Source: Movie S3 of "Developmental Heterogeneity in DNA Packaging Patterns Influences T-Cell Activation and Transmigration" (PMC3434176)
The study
The authors isolate cells from the bone marrow, thymus and spleen of mice and compare the physical behaviour of the nucleus and the arrangement of DNA across stages of T-cell development.

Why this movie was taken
It is one of three live-cell movies, one each for bone marrow cells, thymocytes and naïve T-cells, used to assess the physical plasticity of the nucleus. This one shows a naïve T-cell (the paper isolates these from spleen) from a transgenic mouse expressing H2B-EGFP, a fluorescent histone that labels chromatin. No treatment is mentioned. The images have been thresholded and made binary: the black shape is the nucleus and white is background, so only the outline can be read, not internal chromatin. Single panel, 143 frames, printed clock from 0.00 to 847.74 s (about 6 s per frame if evenly spaced). Scale bar 5 µm. The authors measured nuclear radius from the centroid at 1° steps over time.

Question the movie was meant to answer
How much, if at all, does the boundary of the nucleus fluctuate over time in a naïve T-cell?

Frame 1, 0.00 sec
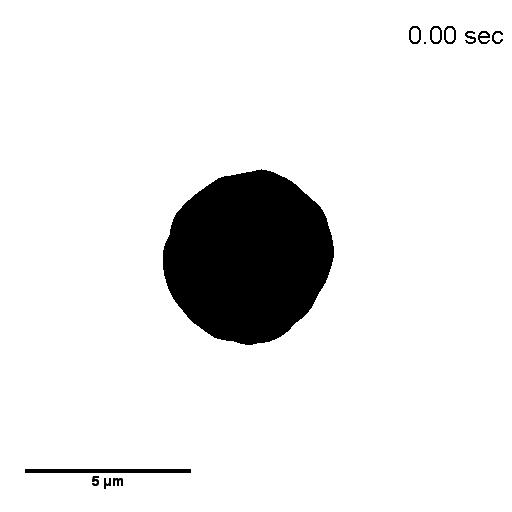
A naïve T-cell is a small, quiescent lymphocyte whose nucleus fills most of the cell, wrapped by a thin rim of cytoplasm. The boundary of that nucleus is set by a balance of forces: condensed chromatin resists from inside, the lamina and nuclear envelope act as an elastic shell, and actin, myosin and microtubules push or pull from outside through the cytoplasm and LINC-complex linkages. In stem and progenitor cells, other work has found soft nuclei, with loosely packed chromatin and little lamin A/C, whose outlines fluctuate readily; compaction and a stiffer lamina damp such motion. Resting lymphocytes carry much heterochromatin but typically little lamin A/C, which naïve T-cells induce on meeting antigen [PMC5849043], so their stability probably leans on chromatin more than on a lamin A/C shell. The movie tests how far this nucleus's edge moves over about 14 minutes.

At the start, the nucleus is compact and nearly circular, about 5.2 µm across, as expected for a resting T-cell. H2B-EGFP marks chromatin, so this outline traces the chromatin edge as a proxy for the envelope. The nucleus shows no deep lobe or elongation, only shallow flattenings and one slight notch on its flank. Whether these are fixed contours or passing fluctuations, a single frame cannot say.

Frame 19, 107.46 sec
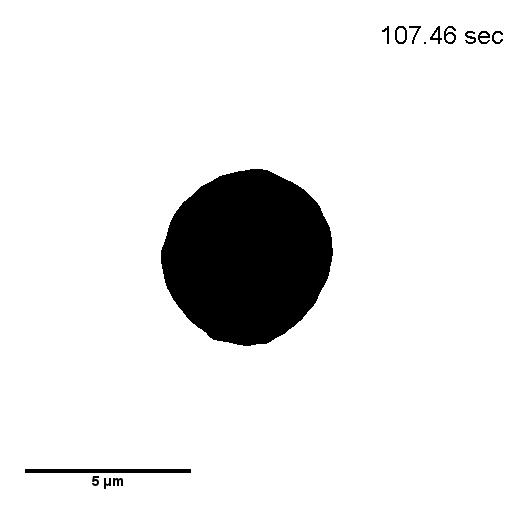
The naïve T-cell's nucleus holds its shape over these 107 seconds: it stays about 5.2 by 5.3 µm, keeps its nearly round outline and barely shifts position. Whatever forces the cytoskeleton applies to it, they are either weak or balanced, or the nucleus is stiff enough to resist them. Dense chromatin would fit the second reading, but an outline alone cannot separate a stiff nucleus from a lightly loaded one.

The earlier question about the fine contours is partly answered. The flank notch is deepest between 42 and 60 seconds, at about 0.08 µm, is shallow by 72 seconds, and now barely interrupts the curve, yet it stays at the same place on the nucleus. That could mark a fixed shallow dent, perhaps where the centrosome or a chromatin-poor patch lies against the envelope. Its depth varies by only about 0.06 µm and from one frame to the next, so thresholding noise could account for the flicker. The nucleus shows no sustained bulge, lobe or travelling deformation.

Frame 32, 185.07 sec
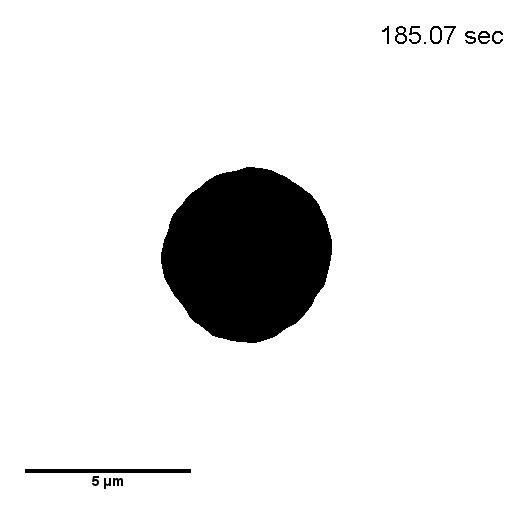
The naïve T-cell's nucleus still resists or escapes net deformation: after another 78 seconds it remains about 5.2 by 5.3 µm, with no lasting bulge or lobe and a drift of less than 0.1 µm. A nucleus yielding slowly to a steady load should have elongated progressively, and this one does not.

One subtle change does build over many frames. From about 130 seconds the chromatin edge on the notch's side, roughly 2 µm farther around the nucleus, flattens inward by about 0.03 to 0.04 µm and is still flattened at 185 seconds. Because it persists instead of flickering, it is a better candidate for a real, gentle indentation than the brief dents are, although a slight tilt or regional chromatin shift could look the same.

The flank notch is visible again at 119, 131 and 143 seconds and shallower at 161. Its position at one site favours a real local feature, such as a chromatin-poor patch at the envelope or a shallow dent, over random edge noise, although its changing depth is near the thresholding limit. If it is a fixed landmark, the nucleus has also barely rotated in the plane, so microtubule motors, which turn nuclei in some other cells, are probably exerting little net torque here.

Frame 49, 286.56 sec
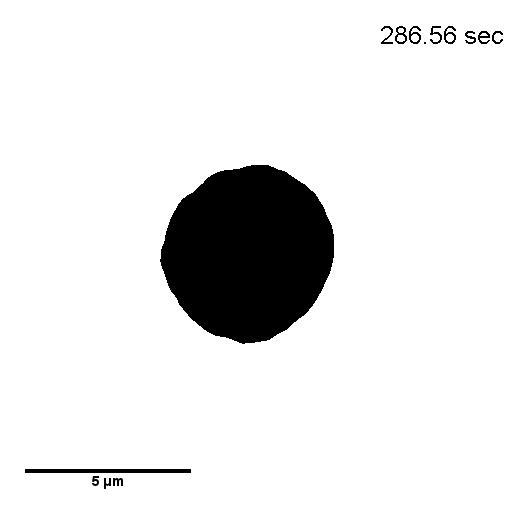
The naïve T-cell's nucleus still keeps its near-round shape, now about 5.2 by 5.4 µm, with no sustained lobe or elongation; it has shifted about 0.1 µm toward one pole since the start. Each dimension is roughly 0.1 µm larger than at 185 seconds. Slight swelling or flattening of the nucleus could do this, but so could a small focus change or a shift of the thresholded edge, so it is not yet evidence of a volume change.

The gentle flattening on the notch's side reaches its greatest depth, about 0.05 µm, near 191 seconds, then fades, and that stretch of chromatin edge has recovered by about 250 seconds. An indentation that grows and relaxes over some two minutes is the behaviour expected of an elastic nucleus under a small, slowly changing load, though a slight tilt could mimic it.

The flank dent is clear at 239, 263 and 269 seconds, nearly absent at 257, deepest at 275 and shallow again by 281, always near its earlier site. This strengthens the case for a local feature on a nucleus that is not turning, whose visible depth changes too abruptly to be taken as envelope movement. New shallow dents near the opposite pole at 287 seconds could be brief ripples or edge noise.

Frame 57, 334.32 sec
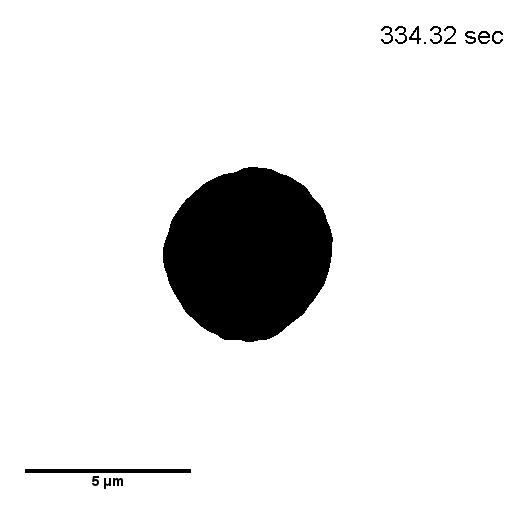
The naïve T-cell's nucleus shows no sustained deformation over these 48 seconds: it stays near-round, does not drift clearly, and ends about 5.1 by 5.3 µm. The roughly 0.1 µm enlargement noted at 287 seconds has reversed, mostly between 328 and 334 seconds. A loss in all directions within one 6-second step looks more like a focus or threshold shift than water leaving the nucleus, so swelling is now a weaker explanation.

The shallow dents near one pole at 287 seconds are gone by 293 seconds, so they were either very brief ripples or edge noise. The flank notch nearly vanishes at 304 seconds, is sharp at 310 and 316, then softens again, consistent with its earlier position. Its persistence over two consecutive frames favours a local feature, perhaps a chromatin-poor patch or a small dent that the chromatin and envelope repeatedly flatten. With a depth of only about 0.1 µm, it still cannot be separated firmly from intensity flicker at a dim edge.

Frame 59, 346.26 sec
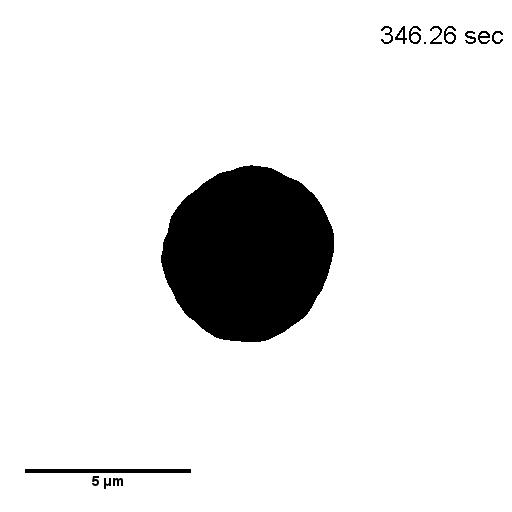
The naïve T-cell's nucleus again shows no net deformation over these 12 seconds: it stays near-round and in place, ending about 5.2 by 5.3 µm. Its width has regained most of the roughly 0.1 µm lost by 334 seconds. Such a quick reversal supports reading that loss as a focus or threshold shift, or at most a very small elastic fluctuation, and not as lasting shrinkage.

A flank of the nucleus is almost smooth at 340 seconds but carries a clear notch again at 346, probably the recurring one. Meanwhile, a shallow dent on the opposite shoulder at 334 seconds is gone six seconds later. That contrast fits a persistent weak spot, perhaps a chromatin-poor patch beneath the envelope, against a background of brief ripples or edge noise. The notch's near-disappearance in a single step means that its visible depth still cannot be taken as real envelope movement.

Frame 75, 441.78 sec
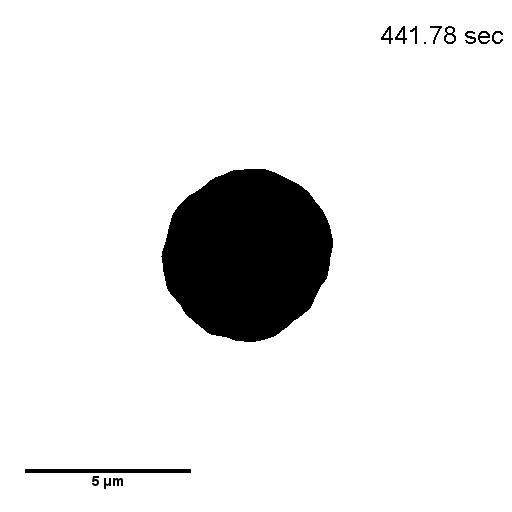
The naïve T-cell's nucleus completes another 95 seconds without net deformation, staying near-round at about 5.2 by 5.2 µm. Its length is roughly 0.1 µm less than at 346 seconds while its width hardly differs, a change within the range already seen to reverse. Over more than seven minutes, then, no slow creep has accumulated, so the nucleus is either under little net load or returns elastically from small pushes.

The flank notch is sharp at 364 seconds, shallower by 376, and remains a faint concavity of about 0.04 µm through most of 394 to 442 seconds, apart from one clear reappearance at 430. It never leaves its site; only its visible depth flickers. That favours a fixed contour of the nucleus, such as a chromatin-poor patch or small envelope dent, overlaid by edge noise, and the unchanged position argues that the nucleus is not turning. Shallow dents also appear at several other sites, including near one pole at 364, 424 and 442 seconds, so small irregularity is not confined to one patch of envelope.

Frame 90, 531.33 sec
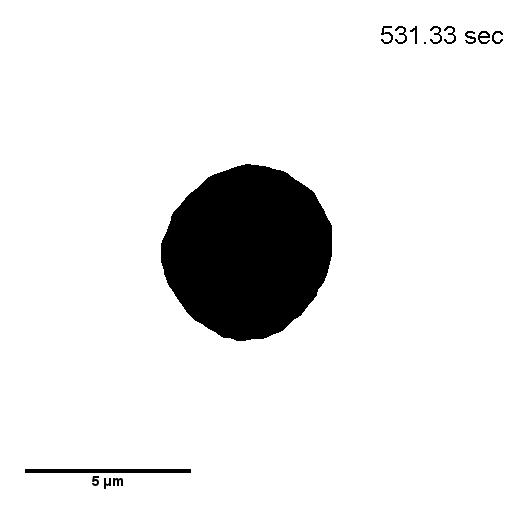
The naïve T-cell's nucleus passes nearly nine minutes without lasting deformation, remaining near-round at about 5.2 by 5.3 µm; since the start it has shifted only about 0.15 µm, toward one pole. Its length is about 0.1 µm greater than at 442 seconds, within the range that has already reversed, so this does not indicate progressive stretching. The nucleus still looks either lightly loaded or stiff and elastic enough to recover from small pushes.

The flank notch, faint at 442 and 454 seconds, is clear at 466 and 472, softer at 490, sharp at 501 and 513, and shallow by 531, at its usual site. It is best read as a lasting local feature, such as a chromatin-poor patch or a small envelope dent, whose visible depth flickers by several hundredths of a micrometre as a dim chromatin edge crosses the threshold. Small irregularities on the opposite flank at 490 and 531 seconds are too slight to interpret.

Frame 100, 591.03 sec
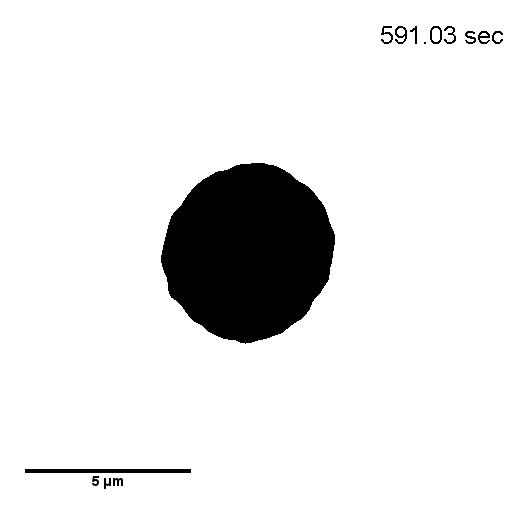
The naïve T-cell's nucleus passes another minute without lasting deformation, staying near-round and ending at about 5.2 by 5.45 µm. Its length is roughly 0.1 µm greater than at 531 seconds and slightly above the earlier peak at 287, which reversed; at 585 seconds it was only 5.24 µm, so this is a jump within one 6-second step and gives no evidence of progressive stretching.

The familiar flank dent is visible at 543 and 549 seconds, faint at 561, sharp at 567, faint at 573, clear again at 579, and nearly flat by 591, when a separate shallow dent appears farther along the same side. Rotation carrying the dent there within 12 seconds is unlikely, since the rest of the outline does not turn. The recurring site still fits a chromatin-poor patch or small envelope dent, while its on-off depth from one frame to the next looks like edge noise.

The boundary has become slightly more scalloped than in the first minutes, at several sites at once. Small envelope ripples could do this, but so could a noisier thresholded edge if H2B-EGFP is bleaching.

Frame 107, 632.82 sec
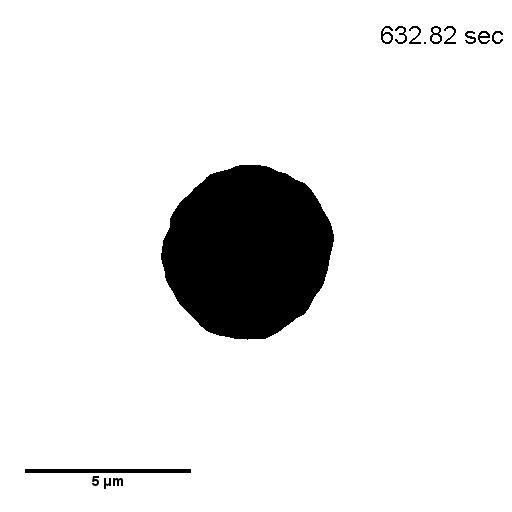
The naïve T-cell's nucleus recovers its usual near-round shape: its long axis shortens from about 5.4 to 5.3 µm while its width stays near 5.2 µm. The axis had already shortened by 597 seconds and partly lengthened again around 621, so these are small reversible changes, or edge shifts, and not progressive rounding. The nucleus still shows no accumulated strain.

The second dent seen at 591 seconds is gone by 597, which makes rotation of the original notch still less likely. The flank notch, inconspicuous at 597, is clear at 621 and 633, apparently at its familiar site, again fitting a chromatin-poor patch or small envelope dent. A tiny knob near one pole at 603 seconds is gone by 609, too brief and small to call a bleb.

Slight scalloping persists at several shifting sites. Envelope ripples remain possible, but weakening H2B-EGFP signal at the thresholded edge would look similar.

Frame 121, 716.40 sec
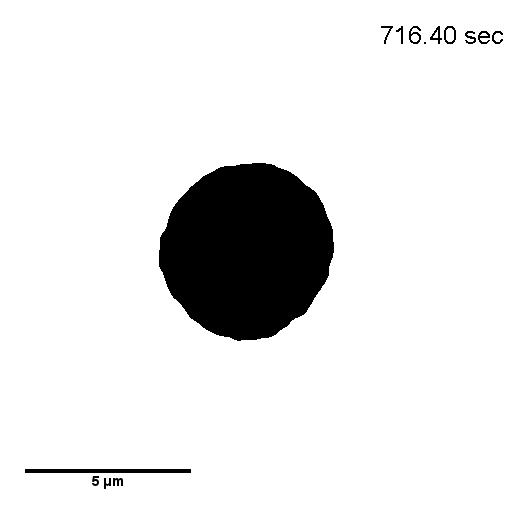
The naïve T-cell's nucleus passes another 84 seconds without lasting deformation, staying near-round. It ends at about 5.3 by 5.4 µm, nearly 0.1 µm larger each way than at 633 seconds and the largest outline so far, though only marginally. Earlier peaks reversed, so neither swelling nor slow yielding is established. After nearly 12 minutes, small pushes on the chromatin and envelope leave no accumulated strain, and the whole nucleus has shifted only about 0.2 µm since the start.

The flank dent is nearly flat at 639 seconds, visible at 645, clear from about 657 to 716 and deepest, at about 0.1 µm, at 698. Its deepest point shifts along the flank by up to about 0.2 µm between frames and comes back, while the rest of the outline does not turn. The dent is therefore best read as a small fixed region, perhaps a chromatin-poor patch or shallow envelope dent, whose edge is imprecisely drawn, and the nucleus shows no rotation.

On the opposite flank, shallow dents at 675, 704 and 716 seconds change position and depth, compatible with brief envelope ripples or thresholding noise.

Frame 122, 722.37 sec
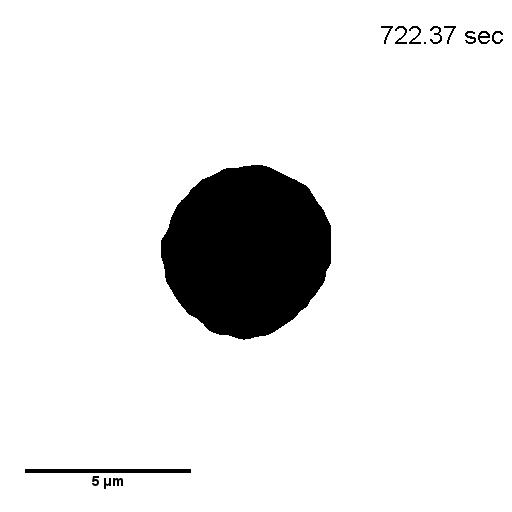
The naïve T-cell's nucleus keeps its near-round shape and position, but its outline draws in on all sides within six seconds, from about 5.3 by 5.4 µm to 5.15 by 5.3 µm. If this were true shrinkage in three dimensions, the nucleus would have lost roughly 7% of its volume with no visible trigger. A focus or threshold shift is more likely, as it was at 334 seconds, and the enlargement at 716 seconds now looks like another reversible excursion and not the start of swelling.

One flank keeps a shallow concavity close to its position at 716 seconds, probably the recurring dent, still compatible with a chromatin-poor patch or slight envelope indentation. By contrast, a dent on the opposite side near one pole smooths out, while faint new dents and flattened stretches appear elsewhere. Brief elastic ripples of chromatin and envelope could produce this reshuffling, but a single step cannot separate them from edge noise.

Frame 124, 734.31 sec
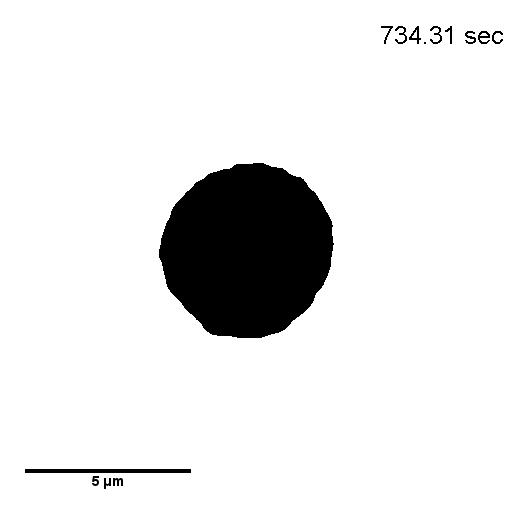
The naïve T-cell's nucleus remains near-round, regaining part of the size lost at 722 seconds: its width returns from about 5.1 to 5.3 µm while its length stays near 5.3 µm. This reversal argues further against true shrinkage. Because only the width recovers, a slight elastic rounding is possible alongside a focus or threshold shift, but the change is no larger than earlier flicker.

The flank concavity, probably the recurring dent, persists at 728 seconds and is nearly smooth by 734. Two shallow dents on the opposite side at 728 soften within six seconds, while a flattened stretch ending in a blunt corner appears near one pole. The chromatin edge therefore changes locally without any distortion growing or travelling. Small, quickly recovering envelope ripples would do this, as would noise at the thresholded edge. After 12 minutes, the nucleus still shows no sign of yielding to a sustained cytoskeletal load.

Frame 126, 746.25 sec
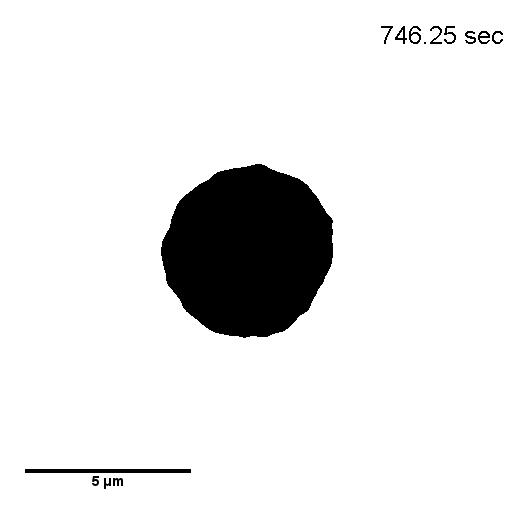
The naïve T-cell's nucleus still holds its near-round shape and position, going from about 5.3 by 5.3 µm to 5.2 by 5.2 µm over these 12 seconds. That small loss lies within the flicker already seen to reverse, so it points to neither shrinkage nor yielding under load.

The flattened stretch and blunt corner near one pole at 734 seconds are rounded out by 740, so they were not the start of a lobe. A tiny point near that pole at 740 is almost gone by 746. One flank meanwhile regains a clear concavity at 746, at the recurring dent's site, and blunt corners appear at the opposite pole and on the far shoulder. Chromatin and envelope recoiling elastically from small pushes would produce such short-lived, scattered changes. Frame-to-frame noise at the thresholded edge would too, and the outline's more angular look at 746 cannot by itself be read as a softer nucleus.

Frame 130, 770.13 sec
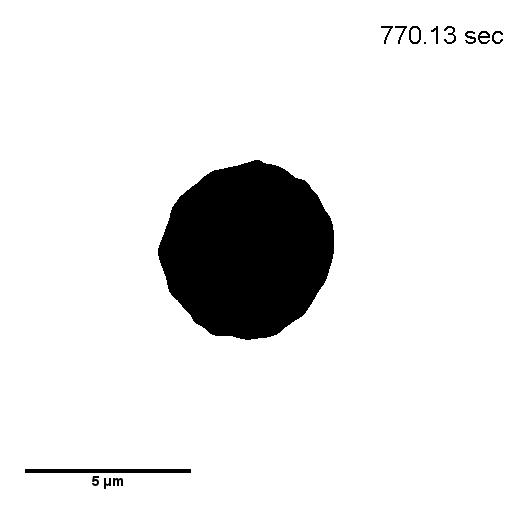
The naïve T-cell's nucleus keeps its near-round shape and position, although its outline enlarges from about 5.2 by 5.2 to 5.3 by 5.4 µm. That equals the largest earlier outline, at 716 seconds, which reversed within one step, so neither swelling nor yielding under load is established.

The flank concavity remains clear at 752 seconds, is fainter at 758, clear at 764, then gives way at 770 to a flattened stretch ending in a blunt corner. A dent on the opposite lower shoulder lasts through 758 and is smooth by 770, while a blunt corner at one pole rounds off at 752 and is sharp again by 764 and 770. Contours that last or return do so at fixed sites on the nucleus, as a standing surface relief would, for instance chromatin patches against the envelope. Their changes in depth, by contrast, carry almost no memory from one 6-second frame to the next, which fits edge noise or ripples that relax faster than the sampling. The scalloping therefore does not show softening.

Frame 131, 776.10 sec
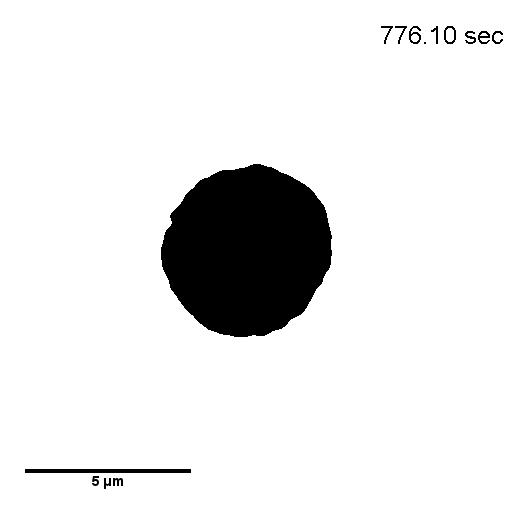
The naïve T-cell's nucleus keeps its near-round shape and position while its outline draws in on all sides within six seconds, from about 5.3 by 5.4 to 5.15 by 5.2 µm. The outlined area falls by 5%; true shrinkage in three dimensions would mean losing roughly 7 to 8% of its volume with no visible trigger, so a focus or threshold shift is again more likely. The enlargement at 770 seconds therefore looks like another brief excursion.

A sharp notch, at the recurring dent's site, now breaks the flank that was only flattened at 770 seconds, and the blunt corner beside it has rounded off. Because the notch sharpens just as the whole edge draws in, a chromatin-poor patch falling below threshold would explain both changes. A local inward pull on the envelope remains possible, but the notch is only about 0.1 µm deep. Elsewhere, one lower shoulder smooths while the opposite one becomes more scalloped, without any lobe forming.

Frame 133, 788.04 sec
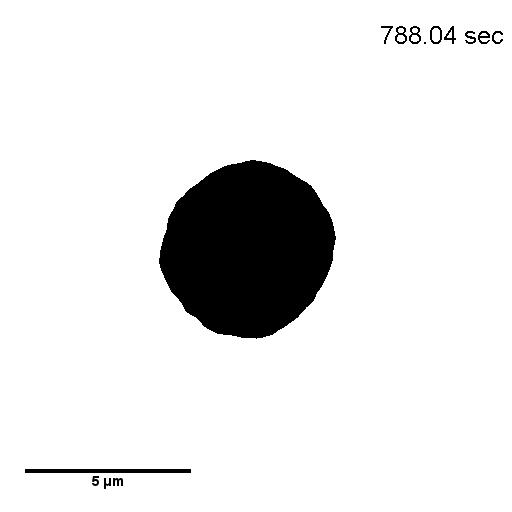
The naïve T-cell's nucleus stays near-round, growing from about 5.15 by 5.2 to 5.3 by 5.4 µm. The gain comes in two nearly equal steps, by 782 and by 788 seconds, and brings the nucleus almost back to its size at 770, so a focus or threshold shift remains likelier than rapid swelling.

The sharp flank notch is gone by 782 seconds, as the outline recovers about half of its loss, and only a faint concavity lies near there at 788. This is consistent with my last reading, that one threshold shift exposed a chromatin-poor patch and shrank the outline together, although the notch flattens proportionally more than the outline regrows. A brief local dip in H2B-EGFP signal at the edge, or a small envelope dent that recoiled within six seconds, would also fit.

A tiny knob near one pole at 782 is also gone by 788. One lower shoulder smooths while the other gains a shallow dent. No local distortion grows into a lobe, so the nucleus still shows no yielding to load.

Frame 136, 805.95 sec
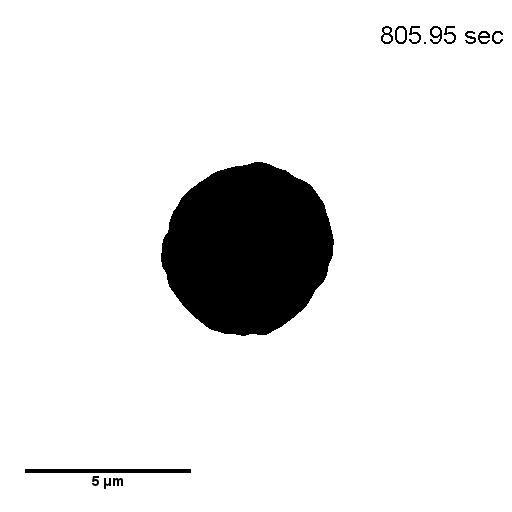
The naïve T-cell's nucleus again holds its near-round shape and position, drawing in from about 5.3 by 5.4 to 5.2 by 5.2 µm. It does not shrink steadily: the width falls by 794 seconds, recovers by 800 and falls again by 806, so focus or threshold flicker remains likelier than volume loss.

One flank carries a clear notch of about 0.1 µm at 794 seconds, is almost smooth at 800, and is notched again at 806, about 0.2 µm farther along. This again suggests a small fixed region, perhaps a chromatin-poor patch, whose edge is imprecisely drawn, since its deepest point has wandered this far before and returned. On the opposite side, a small point and a lower dent are sharpest at 800; the point rounds off by 806 while the dent only softens. The chromatin edge is most scalloped at 800 and then smooths, so the irregularity does not build. Fast elastic ripples or noise at the thresholded edge both fit, and the nucleus still shows no yielding after more than 13 minutes.

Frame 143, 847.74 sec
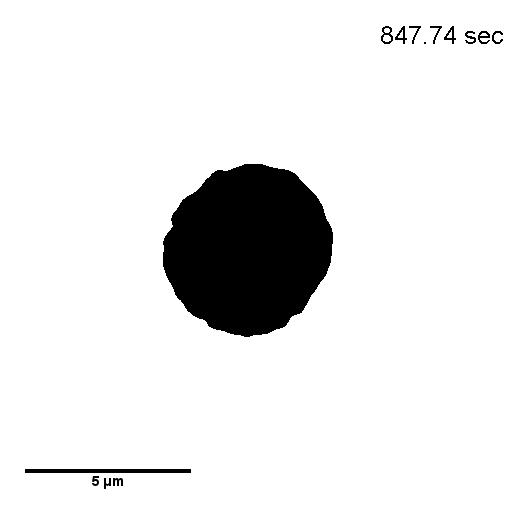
The naïve T-cell's nucleus ends the movie near-round, at about 5.1 by 5.2 µm after 14 minutes, having shifted about 0.2 µm toward one pole. Its length reaches nearly 5.4 µm at 836 seconds and then falls; the last frame has the smallest outline of the movie, but by so little, and after so many reversals, that it is not evidence of shrinkage. Averaged around the edge, the radius varies over the movie by only about 0.03 µm, or 1%, and no point strays more than 0.14 µm from its mean, with no lobe, creep or turning. Dense chromatin and an elastic envelope recoiling from weak cytoskeletal pushes would explain this, but the outline alone cannot separate stiffness from low load.

The flank bearing the recurring dent is nearly smooth at 842 seconds yet sharply notched, about 0.13 µm deep, at 848. The lower opposite shoulder also carries shifting dents throughout the interval, so irregularity is not confined to one weak spot. The chromatin edge is some 40% rougher than at the start. Binary images cannot show whether H2B-EGFP has dimmed, so bleaching remains a guess, alongside small real ripples.

